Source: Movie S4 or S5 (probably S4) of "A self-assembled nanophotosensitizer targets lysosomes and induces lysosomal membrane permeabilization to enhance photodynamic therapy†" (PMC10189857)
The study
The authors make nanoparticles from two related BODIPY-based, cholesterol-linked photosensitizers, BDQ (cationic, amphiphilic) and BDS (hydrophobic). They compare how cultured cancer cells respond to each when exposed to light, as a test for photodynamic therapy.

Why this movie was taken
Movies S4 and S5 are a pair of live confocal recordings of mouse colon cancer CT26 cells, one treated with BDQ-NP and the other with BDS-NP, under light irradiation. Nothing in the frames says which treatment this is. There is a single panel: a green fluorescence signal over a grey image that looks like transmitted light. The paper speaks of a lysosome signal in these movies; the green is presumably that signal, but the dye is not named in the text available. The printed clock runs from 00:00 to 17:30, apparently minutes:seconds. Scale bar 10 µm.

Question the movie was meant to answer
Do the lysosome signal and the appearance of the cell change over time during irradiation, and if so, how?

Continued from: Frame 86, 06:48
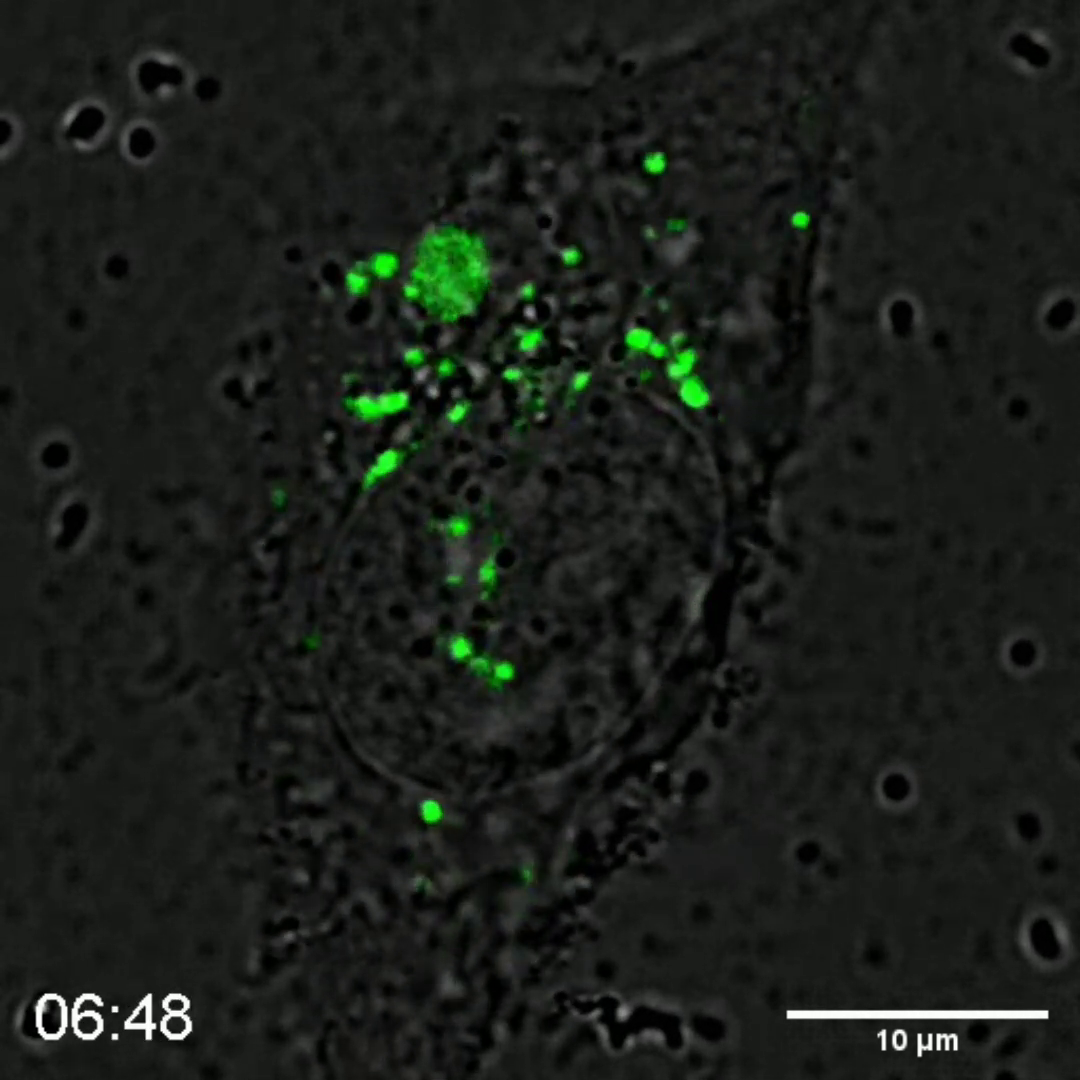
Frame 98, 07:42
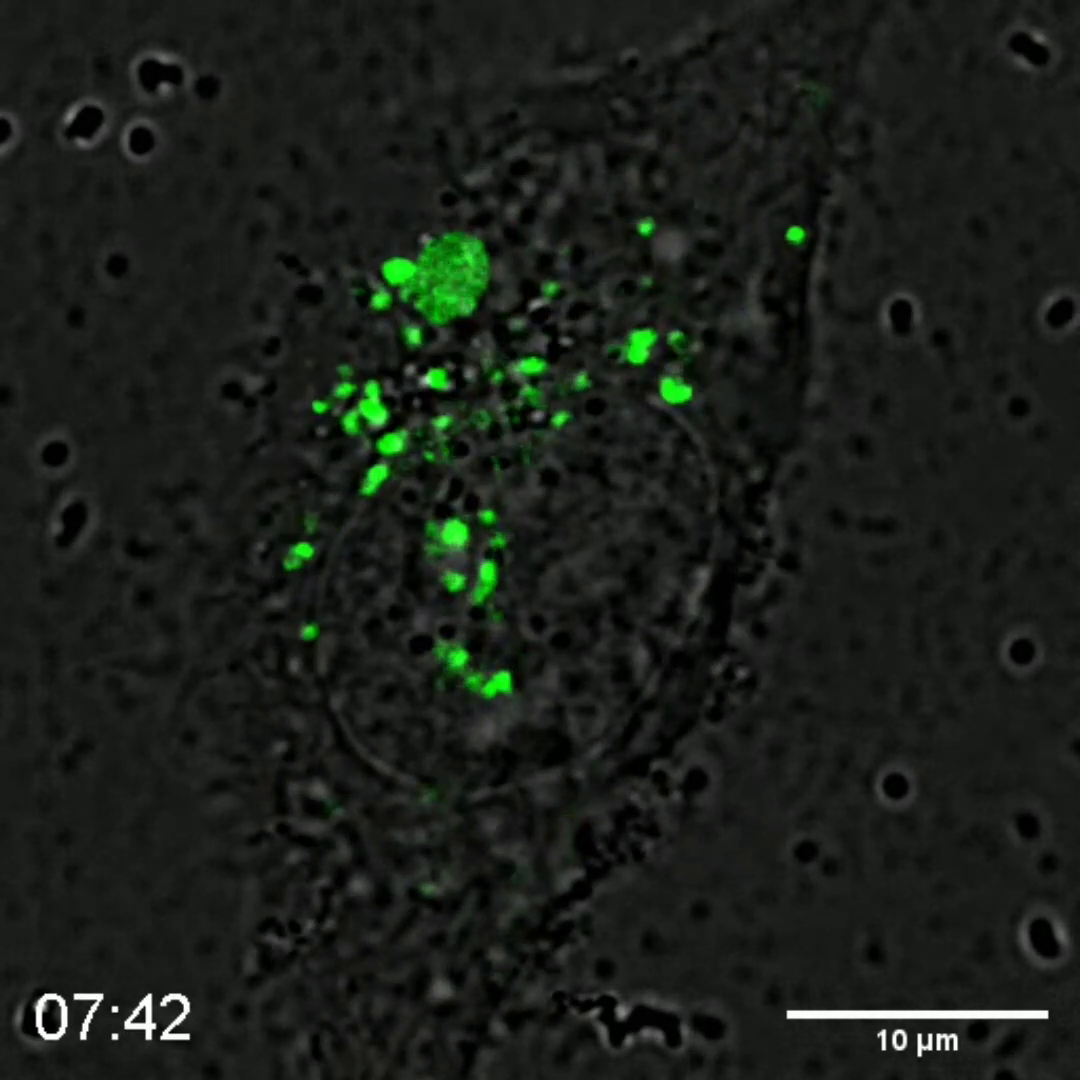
The cell is dispersing its perinuclear lysosomes while their membranes still appear to hold, since the label stays punctate and the total punctate signal rises by about a tenth. The rod-like group beside the nucleus breaks into separate puncta by 07:24, confirming its members were mostly tethered. One then appears to leave and travel more than 3 µm along the side of the nucleus by 07:42, roughly 0.2 µm/s, a rate consistent with microtubule motors and continuing ATP supply. The shoulder chain packs together, then parts into two clumps.

Two lysosomes move against the large body by 07:12 and partly detach by 07:24. A bright, rounded one touches it again at 07:42. The body does not grow, and it brightens only as slowly as before, without a step at either contact, so docking still fits better than full fusion.

Puncta over the nucleus brighten as the nuclear rim fades, suggesting a focal shift. Their recovery argues against their earlier dimming being leakage or bleaching. A lysosome below the nucleus is lost after 07:30; defocus or movement could explain it, though rupture cannot be excluded, since leaked dye need not leave a visible haze.

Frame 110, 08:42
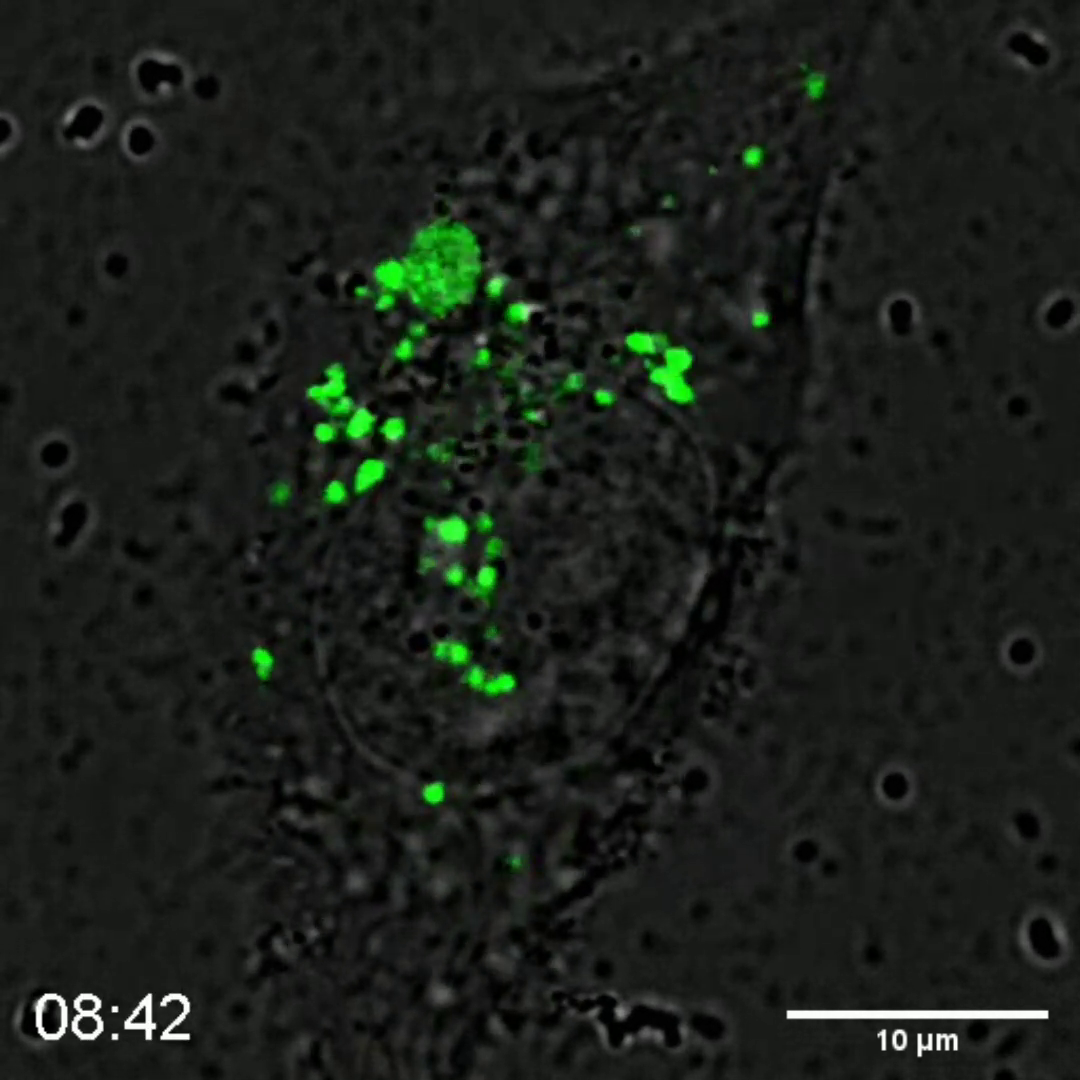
The cell's lysosomes brighten as a population while it keeps moving them, which argues that their membranes still hold: the label stays punctate and its total rises by about a fifth in this minute, most clearly in the group over the nucleus. Continued dye uptake, a change in dye fluorescence or lysosomes entering focus could each contribute.

A bright lysosome appears at 08:12 in the cytoplasm beyond the shoulder and travels almost 3 µm inward toward the perinuclear region by 08:36, about 0.12 µm/s, which suits dynein and continuing ATP supply. It may have come from a faint pair farther out, but no frame shows it on the way, so it could equally have risen into focus. Along the lateral cell edge another, dimming briefly, drifts more than 3 µm inward.

Beside the nucleus, two lysosomes come together and sit as a two-lobed pair by 08:24, tethered or beginning to fuse. The perinuclear group loosens into rounded puncta, while the shoulder lysosomes repack after 08:30, so clustering remains reversible.

The large body keeps a lysosome at its side without growing, which supports lasting docking. Below the nucleus, a faint punctum brightens steadily. If it is the lysosome lost after 07:30, defocus explains that loss better than rupture. No blebs form.

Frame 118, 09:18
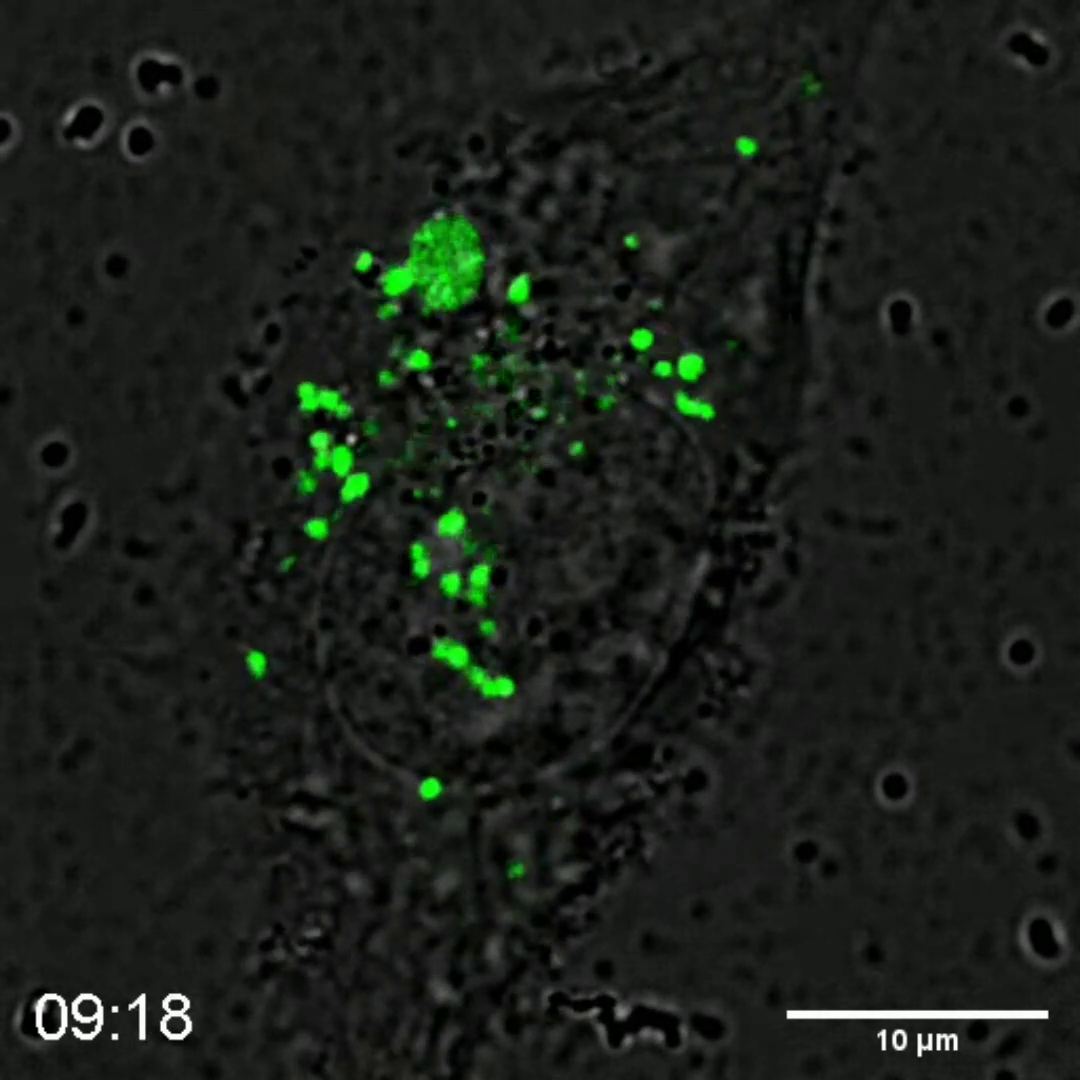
The cell is breaking up its shoulder cluster again while its lysosomes still appear sealed. The group packs into a compact rod by 08:54, sends a small lysosome off one end by 09:06, then separates into rounded units by 09:18, so most were tethered rather than fused. On the other side, the perinuclear group stretches along the nucleus: its lower members slide about 1.5 µm while the uppermost barely move, so they are not held as one rigid unit.

The large body keeps its size and its bright neighbour. Two puncta on its opposite side give way to one larger, elongated unit by 09:06; fusion is possible, but overlap or one leaving focus would look the same.

Many faint specks now dot the cytoplasm between the large body and the nucleus. They remain grainy, which suits small or out-of-focus endolysosomes better than leakage. A lysosome below the nucleus fades by 09:00 and returns at 09:06, the reversibility expected of defocus rather than rupture. Two near the cell edge also dim, which the frames cannot assign to defocus or damage. No blebs form.

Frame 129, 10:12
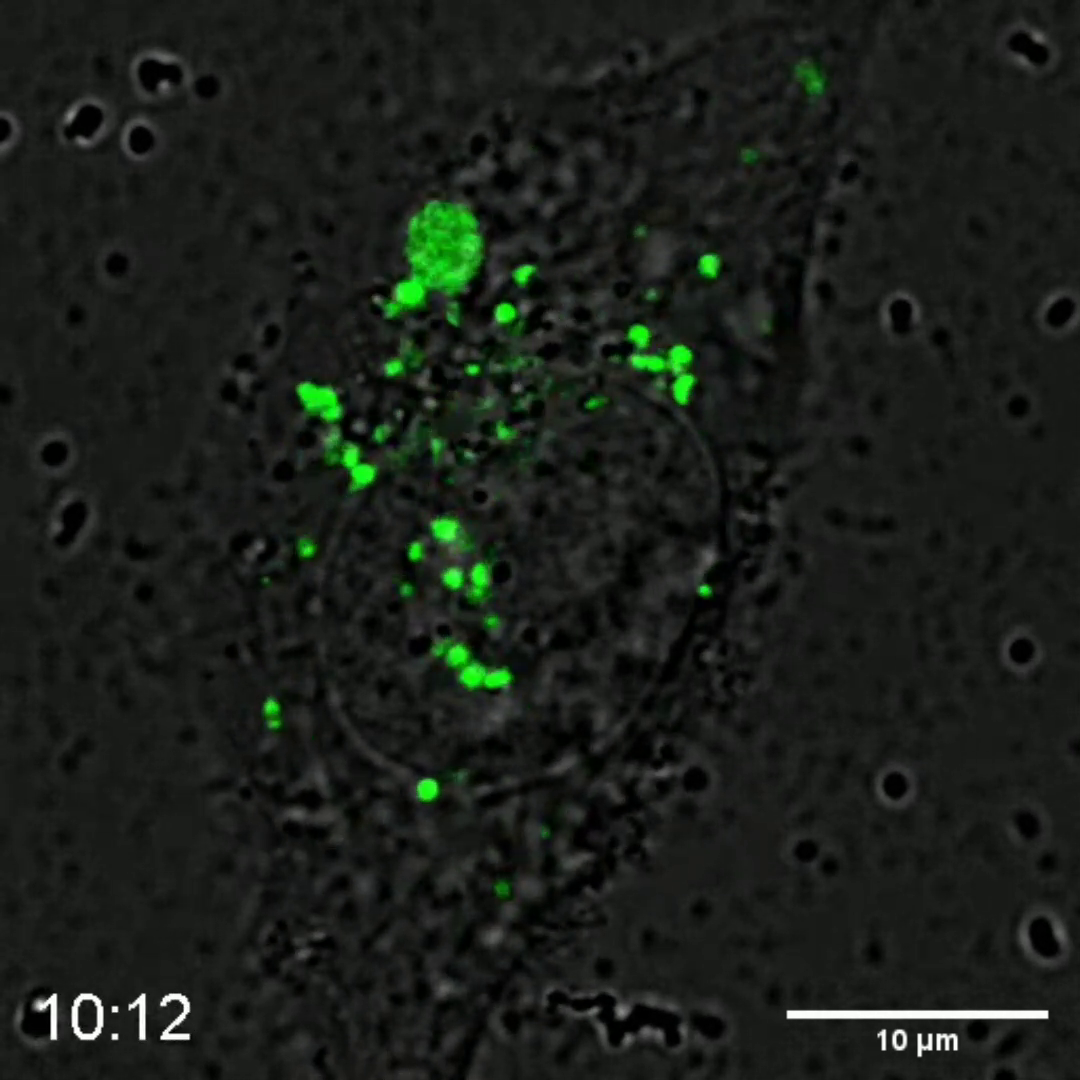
The cell is exporting lysosomes from its shoulder cluster, and their membranes still appear to hold: the label stays punctate, with no broad haze. The cluster strings out along the nuclear rim by 09:42. A small lysosome at its leading end then appears to travel about 5 µm further around the rim by 10:12, averaging nearly 0.2 µm/s. Such a long, one-way run at this speed suggests motor transport on a microtubule, so ATP supply probably continues. Another lysosome appears to leave the cluster outward, moving over 2 µm by 10:12. The rest pack together by 10:00, then loosen, so the cluster acts as a depot rather than a fused compartment.

Near the lateral edge, a lysosome drifts nearly 2 µm and resolves into two puncta, by fission or separation of touching neighbours. The large body keeps its size and docked neighbour. A peripheral lysosome dims while one farther out brightens and the nuclear rim sharpens, favouring refocusing over leakage. No blebs form.

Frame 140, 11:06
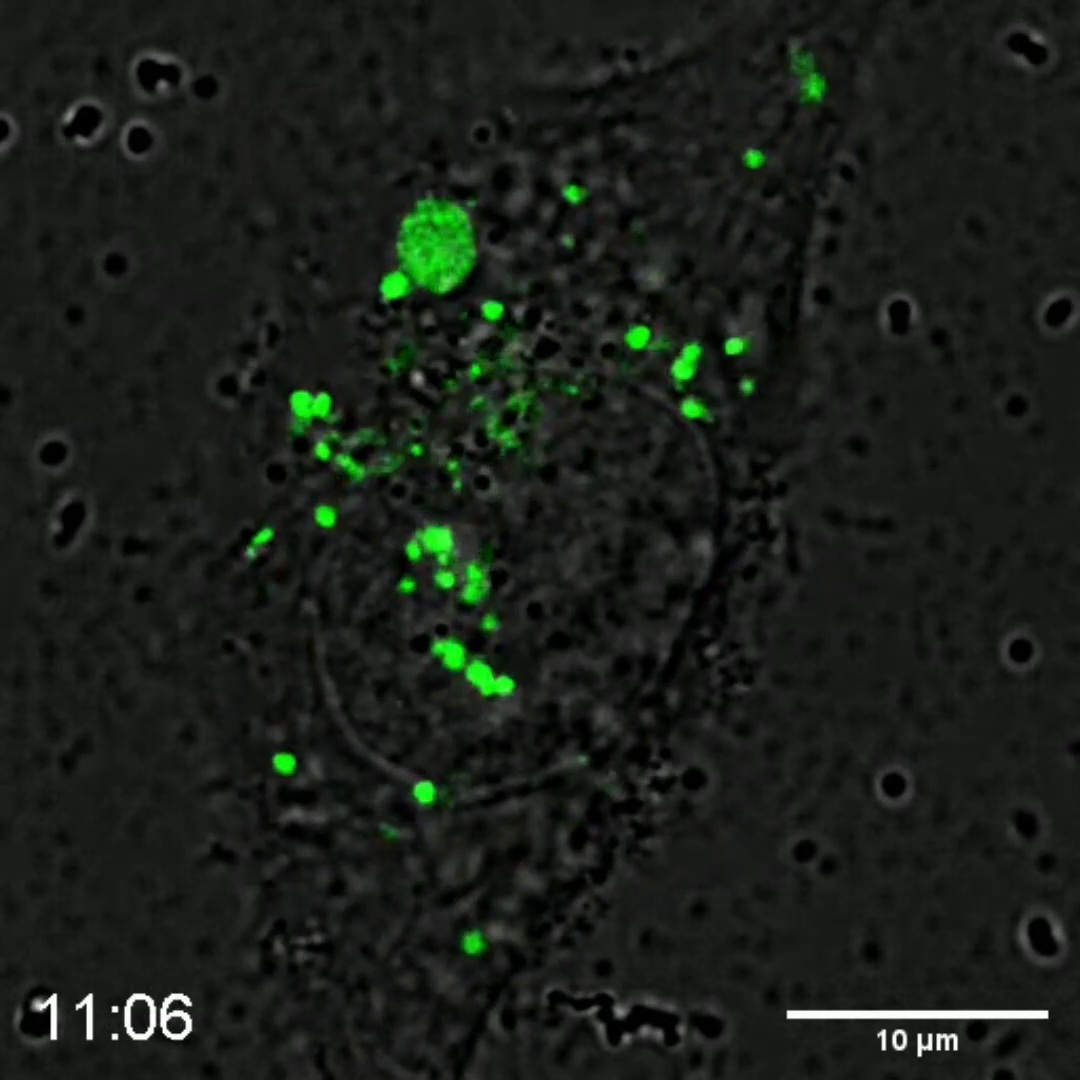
The cell is breaking up its shoulder cluster once more, and its lysosomes still appear sealed past eleven minutes. The group draws into a compact, branched mass by 10:30, forms a chain along the nuclear rim by 10:42, then separates into a pair and single lysosomes by 11:06. On the opposite side, a lysosome lying outside the perinuclear chain brightens and moves about 1.5 µm inward, most of it between 10:18 and 10:30, then stays just short of the chain's end; a short dynein-driven run would fit. In the lower extension, one creeps more than 2 µm outward over the whole interval, much slower, perhaps through brief motor runs or passive drift.

At the lateral edge, the two puncta dim, then return as one brighter unit; overlap, defocus or fusion could explain this. The lysosome that rounded the nuclear rim is lost after 10:18, probably by leaving focus.

Faint signal between large body and nucleus looks more mesh-like, perhaps small or tubular endolysosomes. It stays local while the nucleus gains no haze, arguing against broad leakage. The docked neighbour persists, and no blebs form.

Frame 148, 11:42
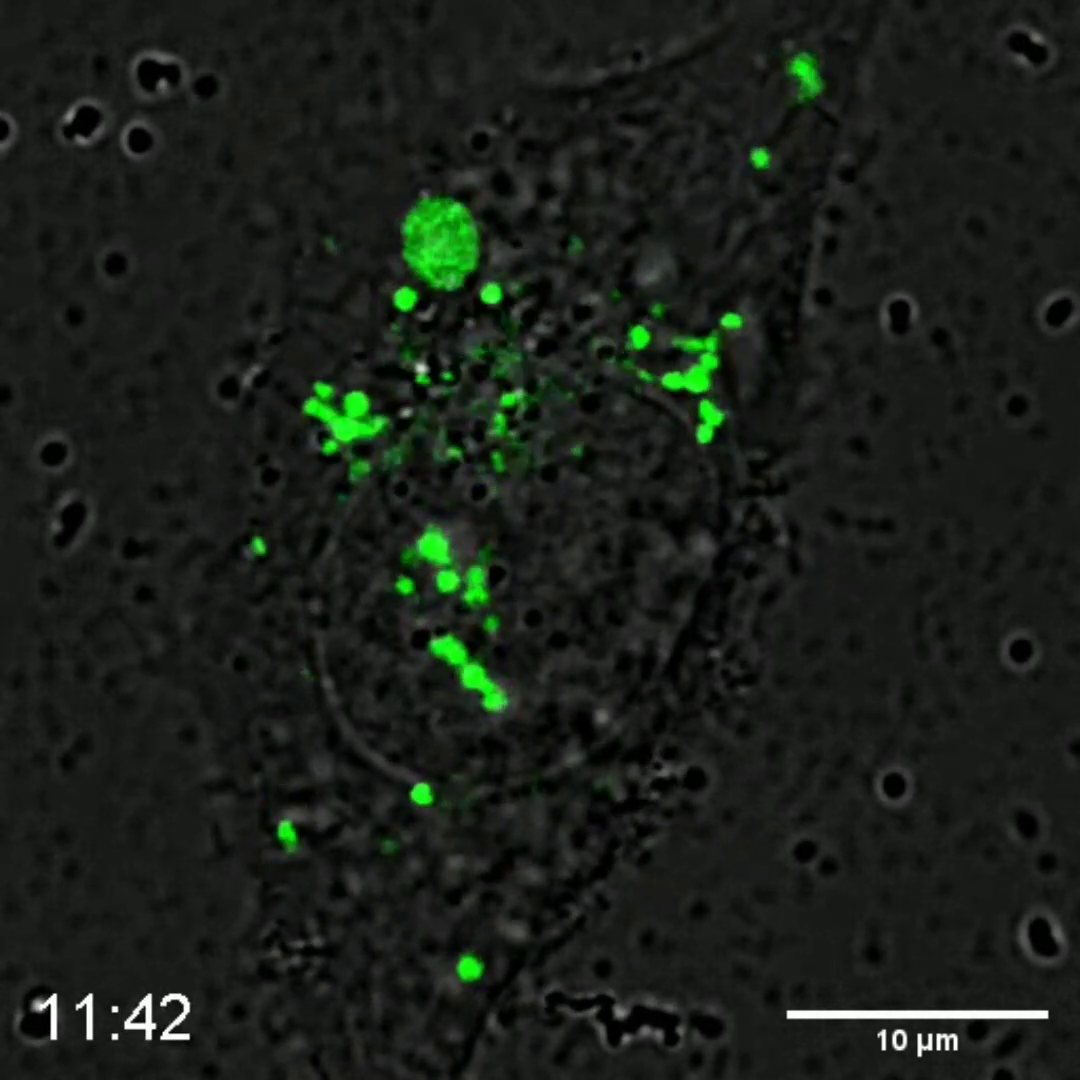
The cell is gathering lysosomes at both sides of the nucleus, and their membranes still appear sealed: the label stays punctate and its total rises by about a tenth. In the perinuclear group, the lysosome that had halted outside resumes its inward course, moving about 1.5 µm by 11:18, and by 11:24 can no longer be told apart from the group. Its neighbours form a row at 11:24, then pack into a lobed clump by 11:36. At the shoulder, separate lysosomes become a branched mass. Thin links between some could be tubules or small, fast-moving lysosomes.

Below the nucleus, one advances outward over 1 µm by 11:18, pauses, then moves again after 11:36. That stop-and-go suggests intermittent motor runs. The lysosome in the lower extension creeps about 1 µm farther.

The large body's docked neighbour slides around its edge and sits clear of it by 11:42, so this docking too was reversible. The body itself is unchanged in size. A peripheral lysosome fades at 11:24 and returns by 11:36, fitting defocus rather than rupture. No blebs form.

